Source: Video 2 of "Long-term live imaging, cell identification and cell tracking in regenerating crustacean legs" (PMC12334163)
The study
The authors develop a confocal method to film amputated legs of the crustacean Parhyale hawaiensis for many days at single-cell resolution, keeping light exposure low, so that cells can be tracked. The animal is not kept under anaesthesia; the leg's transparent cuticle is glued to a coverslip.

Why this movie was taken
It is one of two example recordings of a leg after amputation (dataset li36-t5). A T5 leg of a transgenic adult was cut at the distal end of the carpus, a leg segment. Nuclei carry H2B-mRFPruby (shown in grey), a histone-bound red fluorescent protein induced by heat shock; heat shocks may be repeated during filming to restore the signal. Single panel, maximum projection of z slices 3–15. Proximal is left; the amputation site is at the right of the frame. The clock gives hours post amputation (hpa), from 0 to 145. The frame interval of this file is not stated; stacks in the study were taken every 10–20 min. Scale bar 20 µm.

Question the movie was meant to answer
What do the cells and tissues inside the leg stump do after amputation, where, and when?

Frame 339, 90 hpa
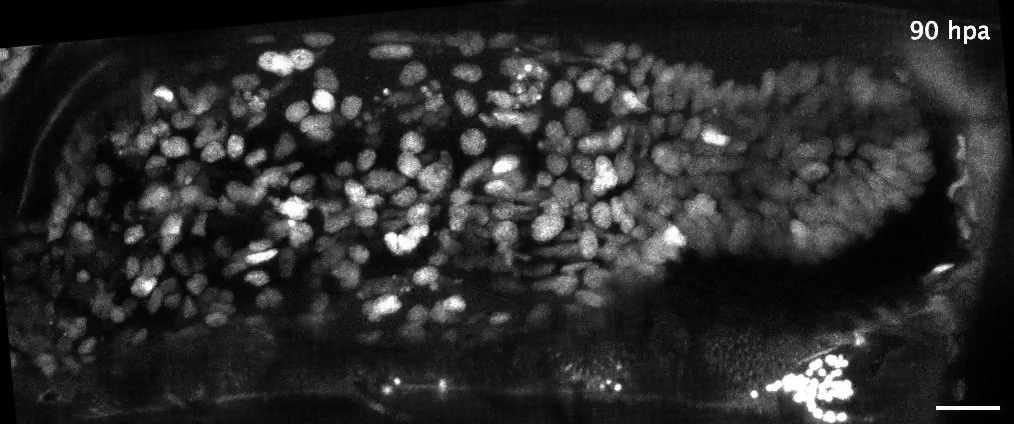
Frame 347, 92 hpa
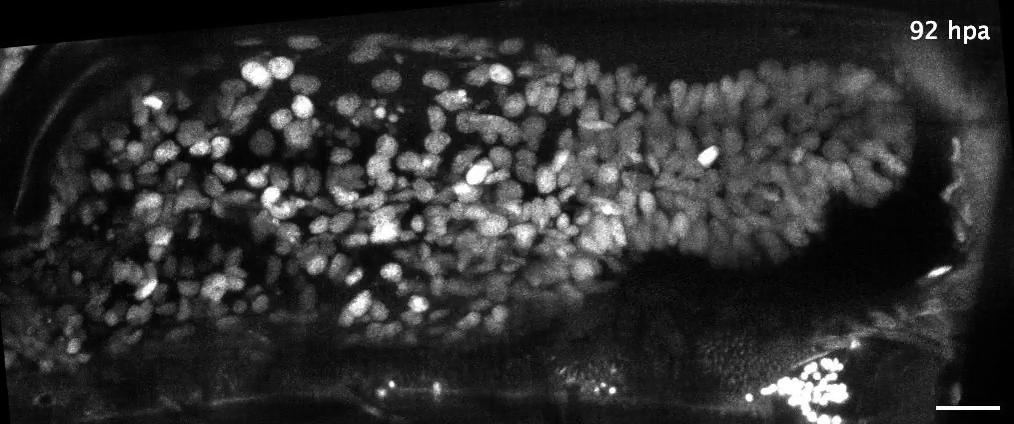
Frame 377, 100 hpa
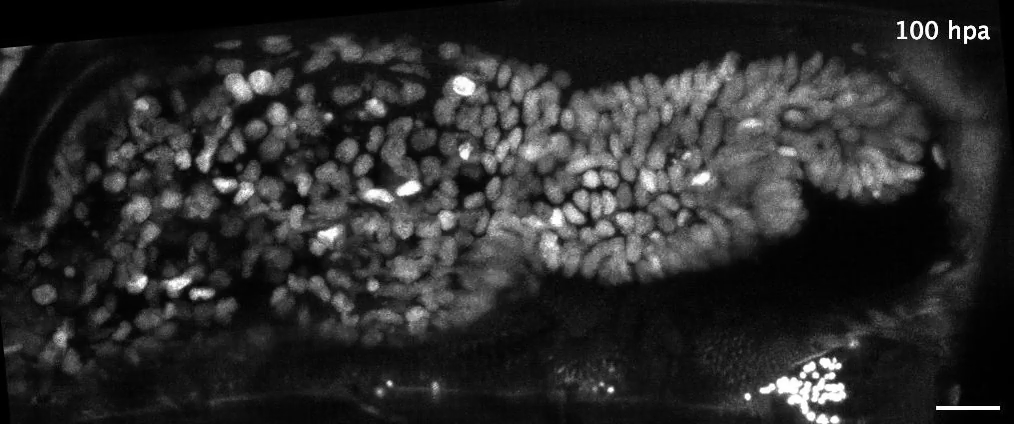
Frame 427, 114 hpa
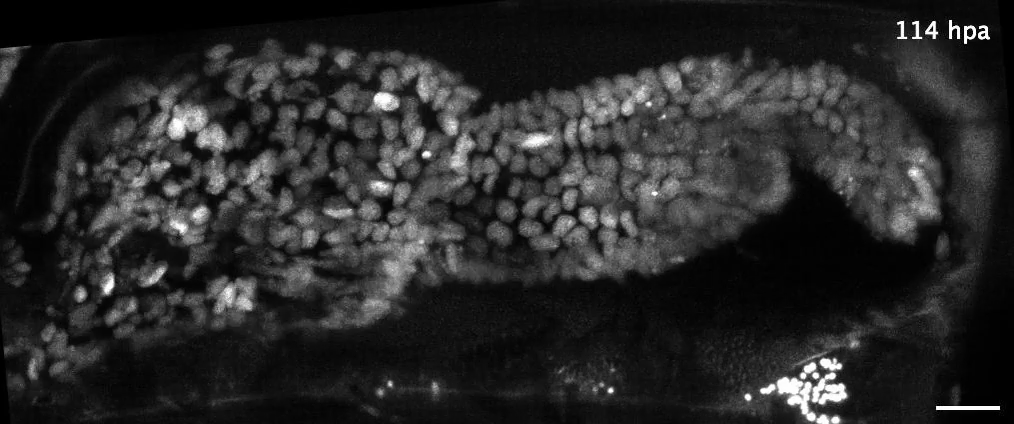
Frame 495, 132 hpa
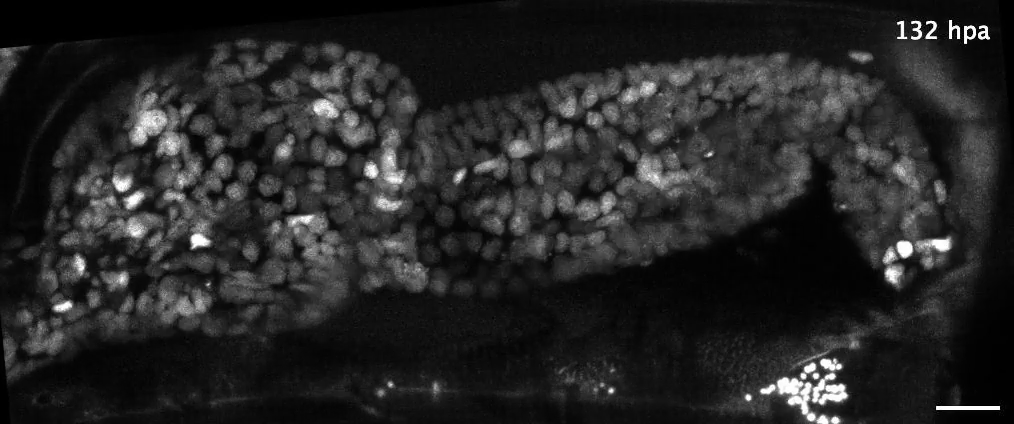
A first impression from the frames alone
The waist first sweeps through carpus tissue, then moves with it, as if a segment boundary becomes fixed near 100 hpa. Frames: from about 92 to 100 hpa the waist shifts about 30 µm proximally while the bright landmark nucleus retreats only about 10 µm, so the gap between them shrinks. From 100 to 132 hpa both retreat by similar amounts and the gap stays roughly constant. Inference: early on, cells on the carpus side are recruited into the bud, so former carpus tissue becomes presumptive propodus. Later the boundary is a fixed set of cells that is simply carried back. That would separate a recruitment phase from a transport phase, which the study's question does not distinguish. A nucleus that may have started at the waist and ended inside the bud (100-114 hpa) suggests recruitment may last a little longer on one flank.

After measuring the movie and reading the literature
Leg waist keeps its cells; marker misled
In one regrowing crustacean leg the waist between two segments shifts by at most about one cell width through the tissue early on, then is carried back with its cells; the larger shift first reported came from measuring against a nucleus that itself slides past its neighbours.

Two tests this claim needs could not be run: tracking in the full z-stack and staining for the joint. Also, one measurement supports a small version of the first reader's idea.

After the stump tissue retracts, a waist forms between the carpus and the new propodus bud. The first reader measured it against one bright nucleus, saw the gap shrink between 92 and 100 hpa and then hold, and inferred that carpus tissue is first recruited into the bud before the boundary freezes.

The observation is right. The upper waist moves back about 24 µm while the nucleus moves 12 µm; the gap falls from 49 to 37 µm and is later about 32-35 µm.

The nucleus is a poor ruler. Over frames 350-377 it gains 15 µm on the waist and overtakes a surface nucleus. The five carpus surface nuclei tracked on that flank gain 1.9-8.5 µm, most in the two farthest away, and none crosses.

Counting across the visible face, with the waist as a line between its two notches, 2 of 28 carpus-side nuclei enter the bud at 93-97 hpa, 1 of 34 at 97-100 hpa and 0 of 30 at 100-104 hpa. The waist gains a median 4-5 µm on carpus nuclei at 93-97 hpa, at all distances up to 40 µm, then 0.1-0.6 µm. So an early shift followed by a hold exists, but it is about one cell width, a third of what the landmark suggests. It may be one row of cells changing side, or the groove apex moving as it sharpens; I cannot separate these.

Contrary evidence: five lower or inner tracks gain 7-10 µm on the lower notch; one mid-face nucleus crosses at 100-108 hpa, and the four nearest the line then gain a median 5 µm. An apparent later crossing on the lower flank was a misplaced notch.

Bud nuclei fan away from the waist while carpus nuclei hold station, so relative motion is detectable. Video 1, one other leg, agrees: over 45 µm of travel carpus bands stay within 4.4 µm. Its early shift of 3-4 µm reverses, so that part does not repeat.

The source paper reports the boundary, retraction and pulsation, and Figure 7 shows two clones across the boundary. Alwes et al. 2016 already report carpus cells contributing to both segments, and retraction. Wolff et al. 2018 describe cells ceasing to mix at embryonic joints. What is left is a modest measurement in one leg; landmark depth, mechanism and hidden faces remain untested.

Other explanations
1. Full first-reader version: about 12-15 µm of carpus tissue recruited at 92-100 hpa. For: landmark gap; lower-flank tracks gaining 7-10 µm. Against: 0 of 5 upper surface nuclei and 1 of 16 face tracks cross over frames 350-377; face medians about 4 µm where n is at least 4. About 0.05.
2. Reduced version: about one cell row sweeps until 97 hpa, then pure transport. For: uniform 4-5 µm gain then near zero; 2 of 28 cross, and both lie within 7 µm of the line; nuclei 905 and 927 move distally; clones on both sides in source Figure 7. Against: same size as the notch definition error, short-lived tracks near the groove, reversed in Video 1. About 0.3.
3. The same gain is groove sharpening or bud-base stretching, not a change of cell fate. For: groove deepens and bud fans out. Not separable here. About 0.55.
4. Focus or registration step at 345/346. Lies before frames 350-366; about 0.05 as the cause.
5. Landmark identity swap: smooth track, one nucleus by eye; under 0.02.
Later crossing on one flank: lower nucleus 1652 looked like a crossing at 405-427, but the unfiltered notch was misplaced at 427; on inspection it stays on the carpus side. One mid-face track, 1830, does cross in 377-405 and was not checked by eye.

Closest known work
PMC5079749 (Alwes 2016, passages opened), nearest: carpus cells contribute to both regenerated carpus and propodus, proximo-distal order is roughly kept, and the proximal leg retracts as the regenerate elongates. Same tissue and retraction; the passages do not time when the waist becomes fixed to cells.
PMC12334163 (source, opened): boundary appearance, retraction, pulsation, clones flanking the boundary.
PMC5929908 (Wolff 2018, passages opened): in embryonic Parhyale limbs cells stop mixing at the ischium/merus joint after about 110 h, with later carpus/propodus subdivision. Same kind of idea, embryonic.
Left as new: a measurement in one regenerating leg that the waist gains only 4-5 µm on nearby nuclei at 93-97 hpa and almost none at 97-104 hpa.

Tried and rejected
Landmark gap as a measure of recruitment: rejected, it slides past surface nuclei. Waist before frame 347: shallow notch and registration step. Lower nucleus 1652 as a late crossing: rejected. Video 1 nuclear linking: too few tracks, band correlation used instead. Optical-flow particles seeded nearest the groove drift 15-27 px distally over 350-377, ambiguous between crossing and stretch. Could not be run: tracking in the full z-stack, joint-marker staining.

